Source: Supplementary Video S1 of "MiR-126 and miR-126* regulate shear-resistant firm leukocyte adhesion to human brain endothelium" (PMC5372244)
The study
The authors raise or lower two microRNAs, miR-126 and miR-126*, in a human brain endothelial cell line (hCMEC/D3), with or without the inflammatory cytokines TNFα and IFNγ, and film leukocytes flowing over the cells to test what these microRNAs do to adhesion.

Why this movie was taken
It is one of a pair, scrambled Pre-miR control and Pre-miR-126. The supplement's legend says this one is the control; the main text cites the two the other way round, so the transfection is not fully certain. The endothelial monolayer (spindle-shaped cells) was transfected and treated with cytokines (1 ng/ml, 24 h). Unlabelled blood mononuclear cells (PBMCs, small round cells) from a multiple sclerosis patient are passed over it. Light microscopy, X10 objective, single panel, no fluorescent marker. Flow is 0.5 dyn/cm2 for 5 min, then 1.5 dyn/cm2 for 30 s; the methods give 40 images/min. No clock or scale bar is visible in the frames supplied; the methods give a field of 640 × 480 µm.

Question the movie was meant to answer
How do the flowing PBMCs interact with the endothelial monolayer during low flow, and what happens to them when flow is increased?

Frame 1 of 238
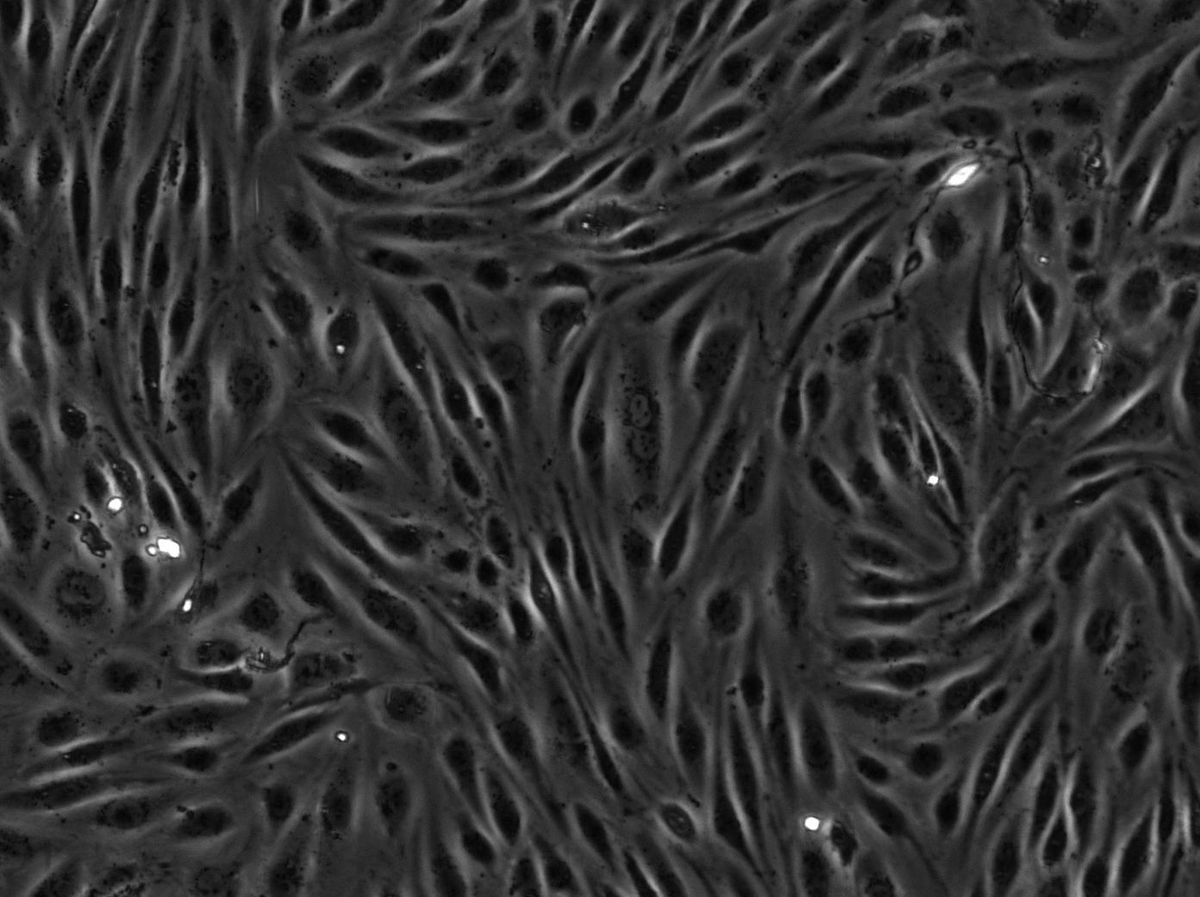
The brain endothelial cells form a confluent sheet, the in vitro stand-in for the vessel wall at the blood-brain barrier. They are spindle-shaped and packed side by side in locally aligned swathes that meet at angles, so neighbours seem to set their orientation rather than one shared flow direction.

In other work, TNFα and IFNγ drive such cells to display selectins, VCAM-1, ICAM-1 and chemokines. Flowing leukocytes are slowed by brief bonds, then chemokine signals activate their integrins: VLA-4 binds VCAM-1 and LFA-1 binds ICAM-1, turning capture into arrest. miR-126 is known to repress VCAM-1, so its level could set how sticky the endothelium is. None of these molecules is labelled here, so inflammatory activation is inferred from the treatment. Low flow will test whether patient PBMCs are captured and held; the threefold rise in shear will then test how strong their bonds are.

For now the endothelium is essentially free of leukocytes: the close-up shows intact cells with dark, granular bodies and almost no small round cells on top. The few bright, compact bodies elsewhere, some clustered or irregular, are probably rounded or dying endothelial cells and debris, though one or two could be early PBMCs. They provide the baseline against which new arrivals can be counted.

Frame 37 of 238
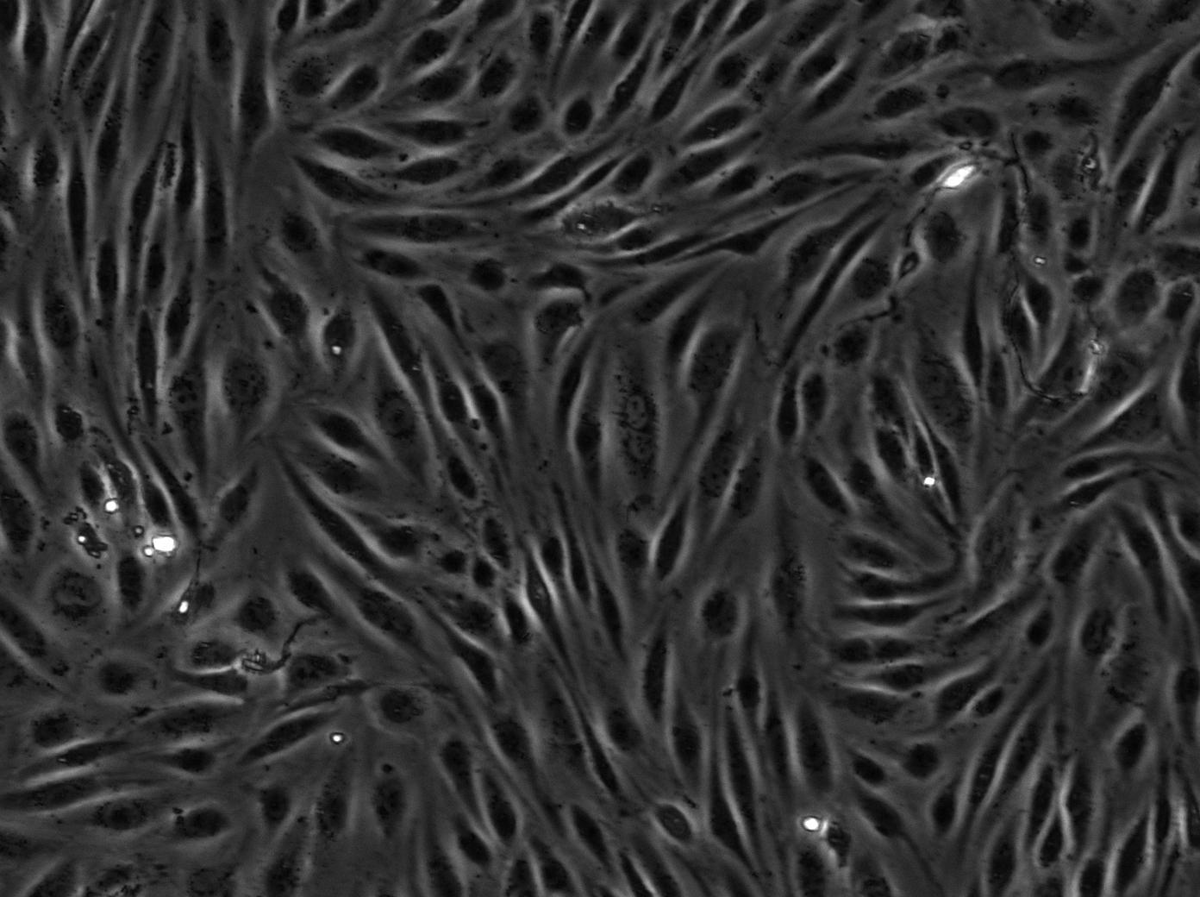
The first PBMCs are now passing over the endothelium, but none has been captured. They leave streaks parallel to one another, because each cell moves several of its own diameters during a single exposure. The streaks give the axis of flow, though not its direction, and each is gone by the next sampled frame. The two faint streaks now present are each about 150 µm long, so these cells are probably carried well above the sheet without forming bonds.

Stragglers have been crossing since the first seconds, and several left much shorter, brighter marks, including one of roughly 20 µm over the elongated endothelial cells near the left edge. Those cells were moving more slowly. They may have been close to the endothelial surface, where fluid is slowest, or briefly tethered by a selectin or VLA-4–VCAM-1 bond. None stayed.

Low adhesion this early probably reflects few arrivals as much as weak bonding. The endothelium keeps its shape and packing. The bright bodies present at the start have all held their places among the endothelial cells, supporting their reading as resident debris or rounded cells.

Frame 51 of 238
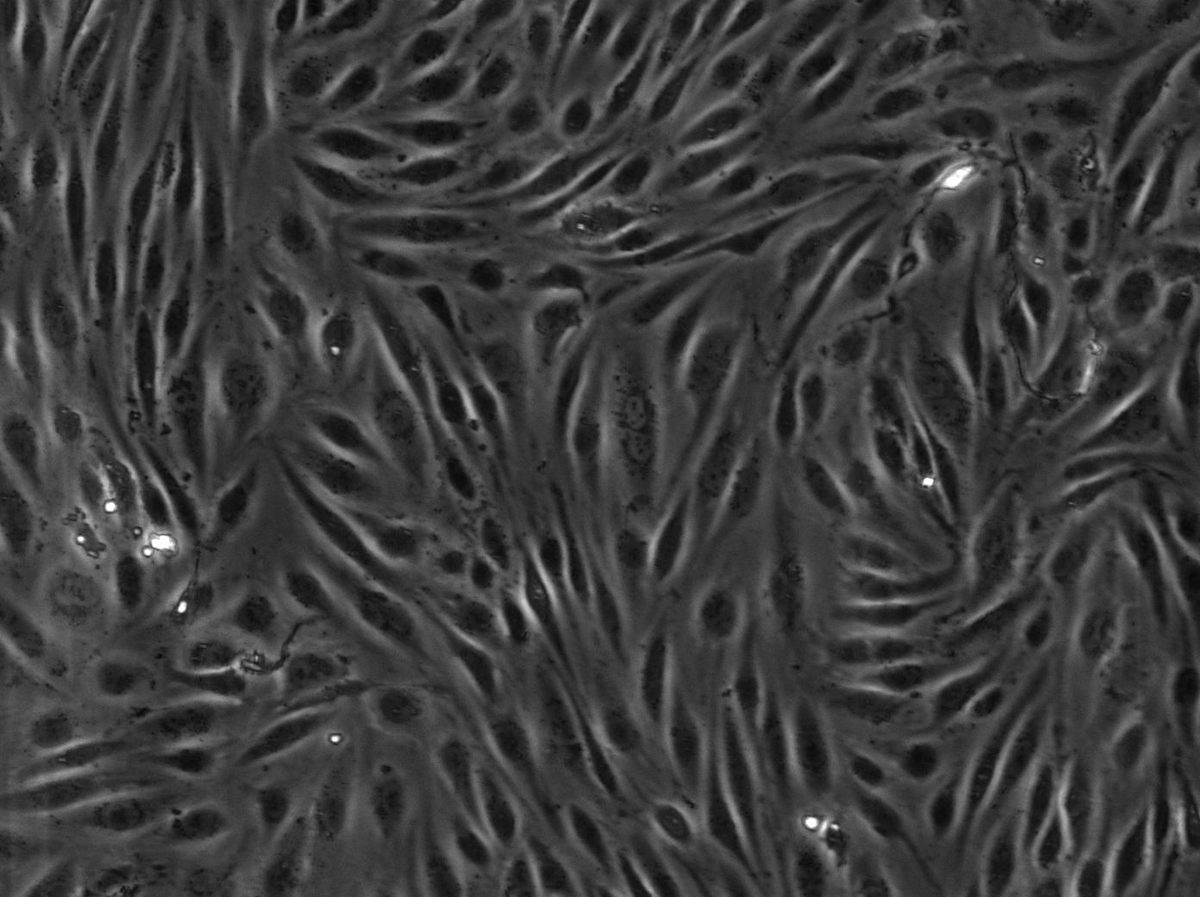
The main stream of PBMCs has now reached the endothelium, but mostly well above it, and none has come to rest. Over about 20 s at the stated frame rate, a pale veil made of long, blurred, parallel smears entered over the left side of the sheet and crossed to the right within roughly 10 s. The smears run along the flow axis and change from frame to frame, as expected of many cells carried out of focus in the faster fluid, so the paleness at the left edge is not thinning of the endothelium.

This does not yet show that the endothelium is non-adhesive. Fluid in mid-channel travels faster than fluid at the wall, so the first cells of a suspension arrive high up, and they must sink or drift to the surface before their receptors can bind. Supply to the wall therefore probably still limits capture. A shortage of VCAM-1 or other ligands would look the same at this stage.

The resident bright bodies keep their places relative to neighbouring cells, so they resist this low shear. The endothelial sheet shows no retraction or gaps.

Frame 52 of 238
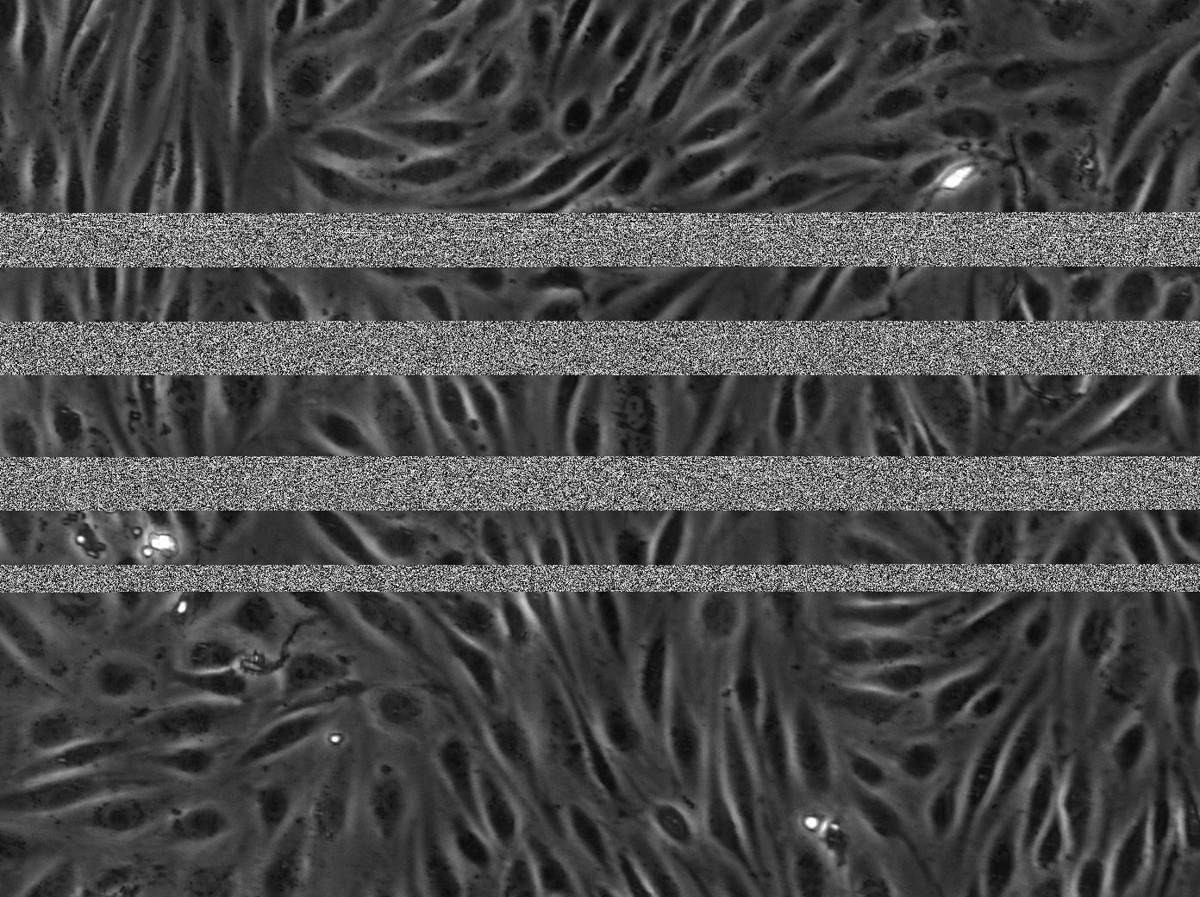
The endothelium shows no response in the parts that can be assessed, and no PBMC has come to rest on them. Bands of noise hide roughly a fifth of the monolayer, so a capture or a passing cell there would be missed; they are a loss of image, not a change in the cells.

Between the bands, the spindle-shaped endothelial cells keep their outlines and alignment, and the resident bright bodies still in view hold their positions beside the same neighbours. Only about 1.5 s has passed at the stated frame rate. That is long enough for a flowing PBMC to cross or tether briefly, but too short to expect visible remodelling of the endothelium.

Faint smears along the flow axis continue above and below the bands, so PBMCs are still streaming overhead. Without a sharp, slow cell at the surface, this says nothing new about how adhesive the endothelium is.

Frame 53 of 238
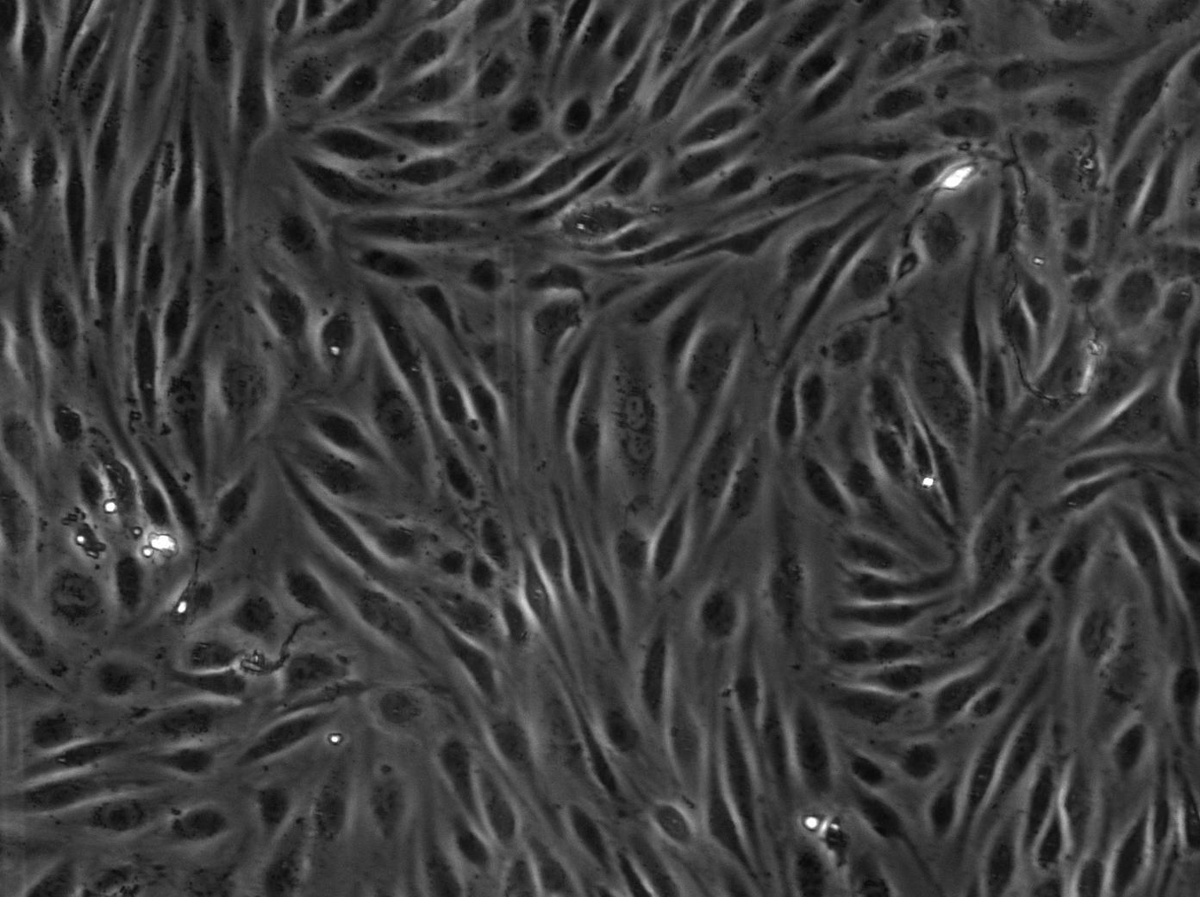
The endothelium has still captured no clear PBMC. With the whole monolayer in view again, the strips hidden a moment ago show the same closely packed spindle cells, with no retraction or new gap and no obvious leukocyte resting on them.

Several small bright bodies reappear there, including one on an endothelial cell in the upper left of the sheet and one among the slender cells to the right. They were covered in the previous frame, so their reappearance is not evidence of arrival. At the stated field size the one at upper left is only about 4–5 µm across, small for a mononuclear cell, so it is more likely a fragment or granule than an arrested PBMC.

Any cell that touched the hidden strips and let go within those 1.5 s would have been missed, but no firm arrest is evident. Adhesion remains near its baseline while long, blurred smears pass overhead, probably because few PBMCs have yet come down to the surface, though weak endothelial capture is not excluded.

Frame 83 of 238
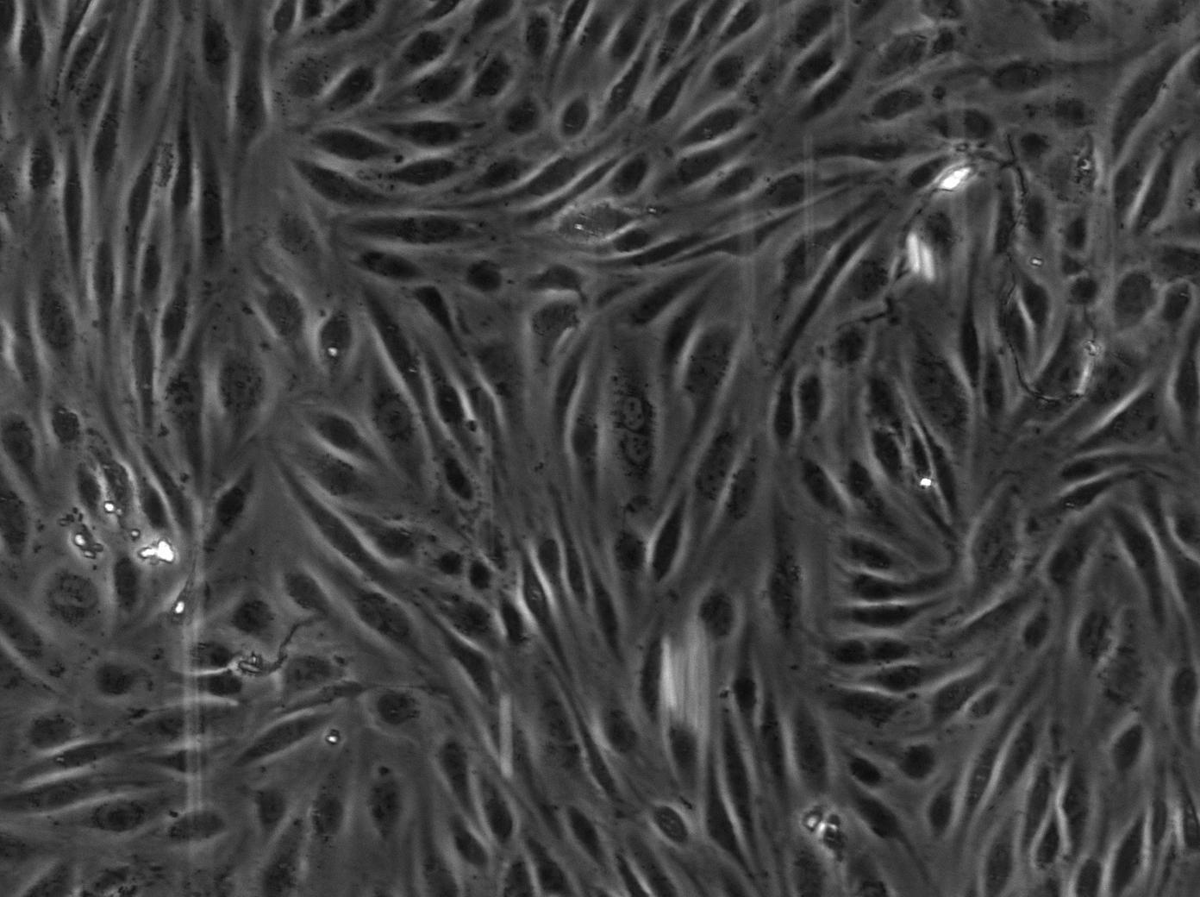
PBMCs are now coming down to the endothelium in greater numbers, but it still holds none of them firmly. Over about 45 s at the stated frame rate, distinct streaks rise from about six to about thirty per frame, and many are now sharp rather than smeared, as cells sink toward the surface from the stream above. No new round cell stays in place. Scarce supply therefore explains the lack of arrest less well than before, though few cells may yet have come close enough to bind.

Two bright, short marks, one over the lower central endothelium and one below the bright resident body at upper right, suggest arrivals travelling near the surface or briefly tethered by selectin or VLA-4 bonds. Both are wider than one PBMC, roughly 28 and 20 µm, so they are probably small clumps or neighbouring cells, whose size alone could alter their motion. Both are gone in the next frame.

The endothelial sheet stays closed. One resident body near the lower edge has faded from bright to dark-edged over some tens of seconds while its neighbours stayed sharp, so it is probably a dying cell or debris changing shape; it is not evidence of capture.

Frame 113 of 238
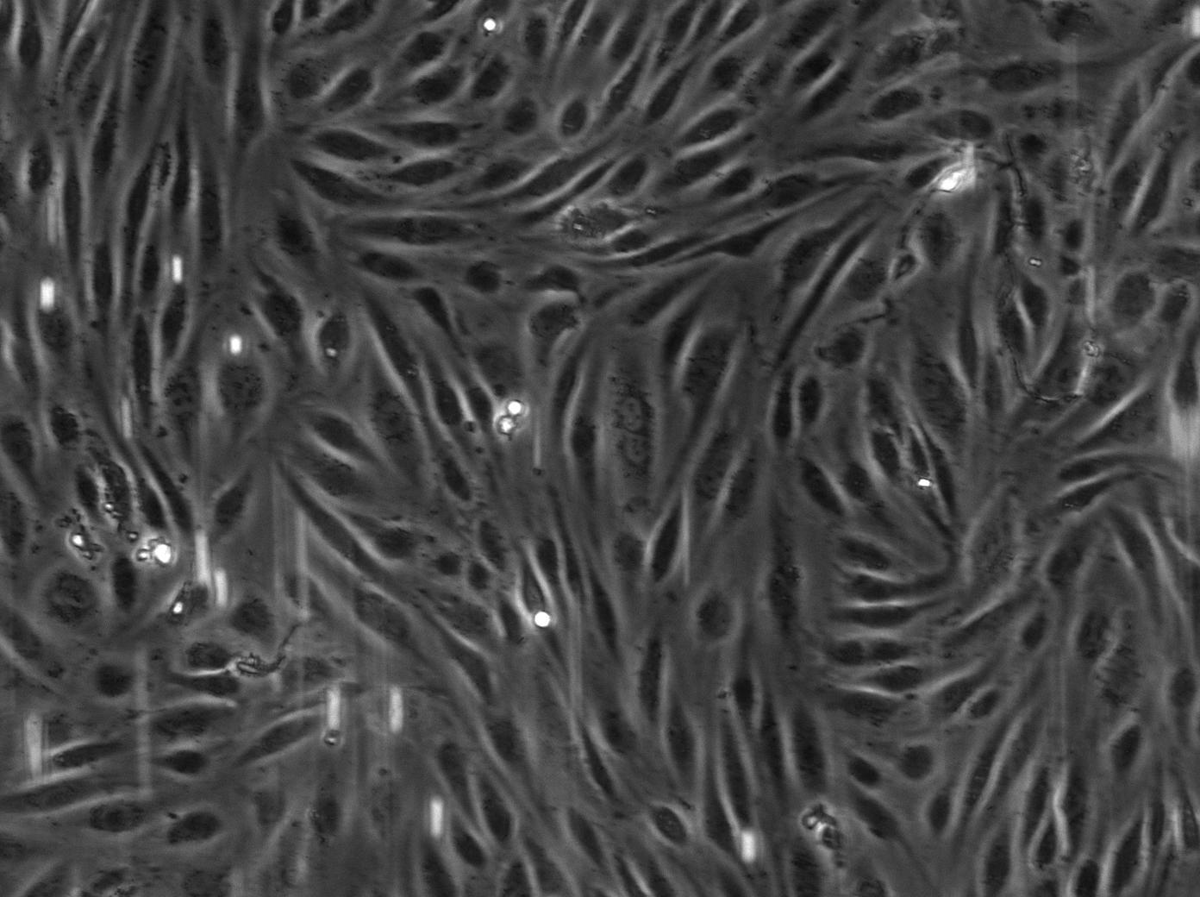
The endothelium has made its first firm captures. A single PBMC near the upper edge has held for about 21 s at the stated frame rate, a pair on the spindle cells left of centre for about 16 s, and another cell over the lower central endothelium for about 12 s. Each is sharp, round and roughly 8 µm across, as expected of a stationary lymphocyte. Staying put against flow fits integrin-mediated arrest, probably VLA-4 on VCAM-1 or LFA-1 on ICAM-1. The pair arrived as a row of three; the lowest cell slipped about 5 µm over some 4 s and then let go, so bonds in one group differed in strength.

Many more PBMCs now leave short, bright marks, so more are travelling slowly close to the surface. That raises the chance of binding, but rolling and unbonded drift near the wall would look alike here. Most arrivals still pass, and the endothelial sheet remains closed.

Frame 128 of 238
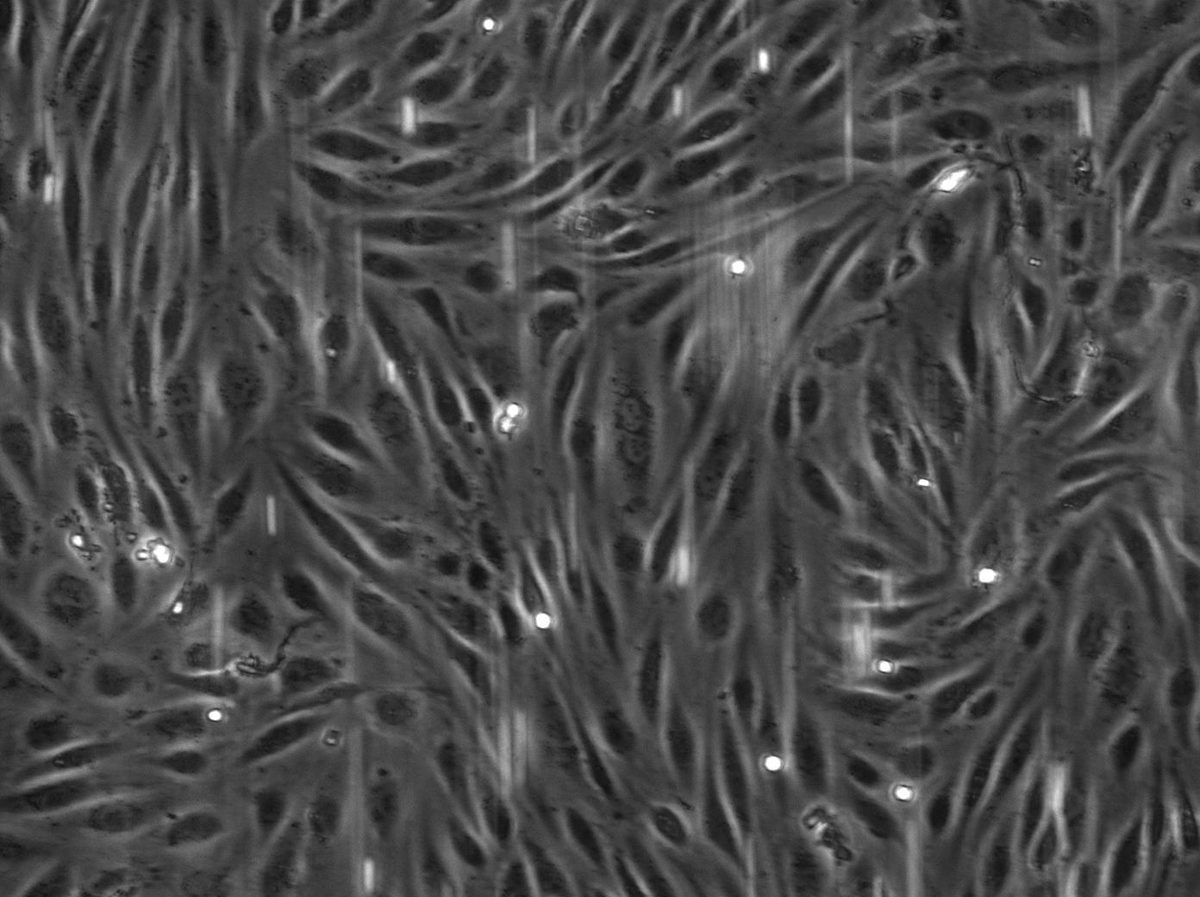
The endothelium is now capturing PBMCs in several places, and the earlier captures have all held for another 22 s or so at the stated frame rate. One new arrest, on the upper central endothelium, began with a lone cell that stopped; a small group lodged beside it in the next frame and was gone 1.5 s later, while the first cell has now held for about 16 s. That cell probably bonded directly to the endothelium, whereas the group was held only weakly or by its neighbour.

A second PBMC, beside the fan of slender cells to the right, has held for over 7 s. A third, near the lower edge, seems to have slipped by about a cell diameter before its present position, so its bonds may still be turning over. Three more sharp, round cells have only just appeared and could be brief tethers.

Most PBMCs still stream past. The rise in captures probably reflects more cells meeting an already adhesive surface, since seconds are too short for the endothelium to make new VCAM-1 or ICAM-1. The sheet remains closed.

